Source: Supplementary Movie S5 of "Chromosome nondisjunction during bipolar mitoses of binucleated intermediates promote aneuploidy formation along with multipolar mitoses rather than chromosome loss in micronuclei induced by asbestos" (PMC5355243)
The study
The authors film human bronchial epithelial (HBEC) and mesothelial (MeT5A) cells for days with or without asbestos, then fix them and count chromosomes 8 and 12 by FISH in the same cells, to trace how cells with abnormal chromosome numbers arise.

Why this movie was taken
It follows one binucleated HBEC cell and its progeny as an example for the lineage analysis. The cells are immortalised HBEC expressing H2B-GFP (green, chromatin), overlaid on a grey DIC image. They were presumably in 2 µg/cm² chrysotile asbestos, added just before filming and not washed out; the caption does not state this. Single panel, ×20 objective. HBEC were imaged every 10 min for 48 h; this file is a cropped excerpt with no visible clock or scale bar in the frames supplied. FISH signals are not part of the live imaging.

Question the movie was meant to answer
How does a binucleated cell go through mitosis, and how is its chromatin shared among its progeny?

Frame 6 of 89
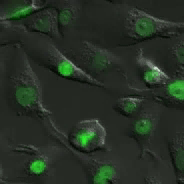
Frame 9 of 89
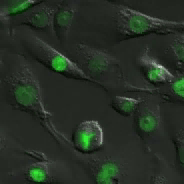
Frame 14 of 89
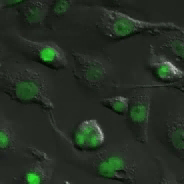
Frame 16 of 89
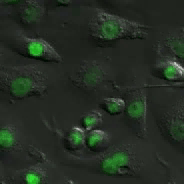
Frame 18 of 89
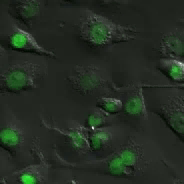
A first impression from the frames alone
Unequal plate arms may have set the daughters' unequal chromatin shares before anaphase. In frames 9-13 the plate looks more like a T than a symmetric Y: one stem seems longer or heavier than the two short arms. At frame 14 one mass lies between the short arms, and two masses flank the stem. The daughter formed between the short arms is the smallest at frame 16, in cell body as well as H2B-GFP (about 28%, against 34 and 38%). Suppose each arm splits evenly into the two sectors beside it. The noted shares then imply arms holding about 44% (stem), 32% and 24% of the chromatin. This is arithmetic from the shares, not a measurement of the arms. It gives a testable idea: the imbalance comes from how many chromosomes attached between each pole pair, so plate geometry could predict which daughter gets least. The 28/34/38% split persists about 5 h later (24/35/42%), so it was not a passing effect of focus or condensation.

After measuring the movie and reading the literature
Unequal three-way chromosome plate and unequal daughters
In one filmed two-nucleus lung cell that split in three, the daughter opposite the heaviest arm of its T-shaped chromosome plate received the least chromatin, but the two shorter arms did not match what the other two daughters received, and whether the arms caused the imbalance is untested.

The cause proposed here cannot be tested in this material, and part of the prediction failed. There is one measurable tripolar cell, no z-stack, no spindle marker and no chromosome tracking. What follows describes that cell only.

A binucleate cell rounds up, forms a T-shaped plate and divides into three. The description holds. Images are repeated two or three times, so frames 9-13 are two independent images. In both, under two fitting models, the stem is the heaviest arm, with 41-49% of H2B-GFP: four of four fits. Equal plates simulated with tilt reached 43% in 0 of 44 runs. Against this, sector sums vary with the assumed meeting point of the arms, and one of two fits at 20 min makes the stem lightest.

The daughter opposite the stem has the smallest nucleus and about 27% of the chromatin, against about 35% and 38%. It is poorest in ten of ten images from 60 to 150 min, and again at 300 and 340 min. In two bipolar movies, daughters stay within 46-54%, so the imbalance is real.

The source paper holds an independent check. Figure 2A follows this same cell and gives chromosome 12:8 counts of 2:2, 3:4 and 3:2. Following the outlines through the movie, the top, right and left daughters have 4, 7 and 5 of 16 probed chromatids, the same order as H2B-GFP. The identity of the small daughter depends on following it past a neighbour.

The two short arms do not fit. The shares and FISH both require the right arm to exceed the left. Four of six fits, including both at 40 min, show the reverse, and a simple count finds them nearly equal. Late movement, non-separating sisters or poor resolution might explain this; none was tested.

Chance is a serious rival. Random chromatids give a smallest daughter of 27% or less in 9% of draws, and FISH favours unequal arms only twofold. The heavy arm would lie opposite the poorest daughter one time in three by luck.

The nearest paper opened, PMC2289843, reports tripolar shares of 18-46% and had already stated, then rejected as a strict rule, the model in which sisters separate across plate axes. PMC7250578 reports uneven DNA in tripolar divisions of new tetraploids. What remains is a single cell in which plate arms, chromatin shares and FISH can be compared: the heaviest arm points to the poorest daughter, and the finer forecast fails. Figure 1 shows the only other multipolar division, whose movie is clipped, so repetition cannot be tested here.

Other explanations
(1) Chance allotment, with no predictive geometry, about 35%. For: independent random chromatids give a smallest daughter of 27% or less in 9% of draws, 28.5% or less in 25%; near-random segregation was reported in PMC2289843; heaviest arm falling opposite the poorest daughter is 1 in 3 by chance; n = 1. FISH favours 44/24/32 over equal arms only 2-fold (0.021 vs 0.011), and 74% of random patterns per tetrasomic chromosome also fit sister separation. Against: unequal stem is present before anaphase; equal-probability arms with strict separation give 27% or less in only 1.6% (8% for 28.5%). (2) Stem looks heavy from tilt, thickness or chosen junction, about 15%. For: sector sums depend on junction; 20-min free-width fit puts the stem at 21%. Against: 0 of 44 tilted equal plates reached 43%; signal total stable. (3) Chromosome movement in the 10 min between the last plate image and frame 14, or non-separating sisters: could explain the short-arm mismatch; neither tested; compatible with the main reading. (4) Focus or display artefact in daughter shares, under 5%: top stays least at 300 and 340 min, and FISH ranks the three alike.

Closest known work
Nearest: PMC2289843, opened in passages. Same: tripolar DNA shares unequal, 18-46%; model of sister separation across metaphase axes, tested by FISH and rejected in favour of random allotment where counts allowed. Differs: the passages read do not relate arm mass to daughter share in one living cell. PMC7250578, opened in passages: same origin in newly formed tetraploid cells and uneven DAPI at tripolar poles; differs in having no arm-to-daughter comparison in passages read. PMC5355243 (source, opened): same cell with FISH but no arm or H2B-GFP measurement. What is left as new: one cell in which plate arms, H2B-GFP shares and FISH can be compared.

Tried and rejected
Against the reading: short arms reversed in 4 of 6 fits; free-width fit at 20 min puts stem lightest, 21%; stem not longest at 30 min; sector sums junction-dependent, stem down to about 36% at 40 min and 32% at 20 min; bar halves near even; left and right daughters nearly tie at 130 min; FISH only 2-fold in favour. Pole spacing gave no stable predictor: top-left/top-right/left-right 10.3/11.0/13.2 px at 50 min, 20.3/19.2/17.0 at 60 min. Rejected uses: S4 arms (clipped); frames 9-13 as five samples (duplicates); FISH as proof of sister separation.

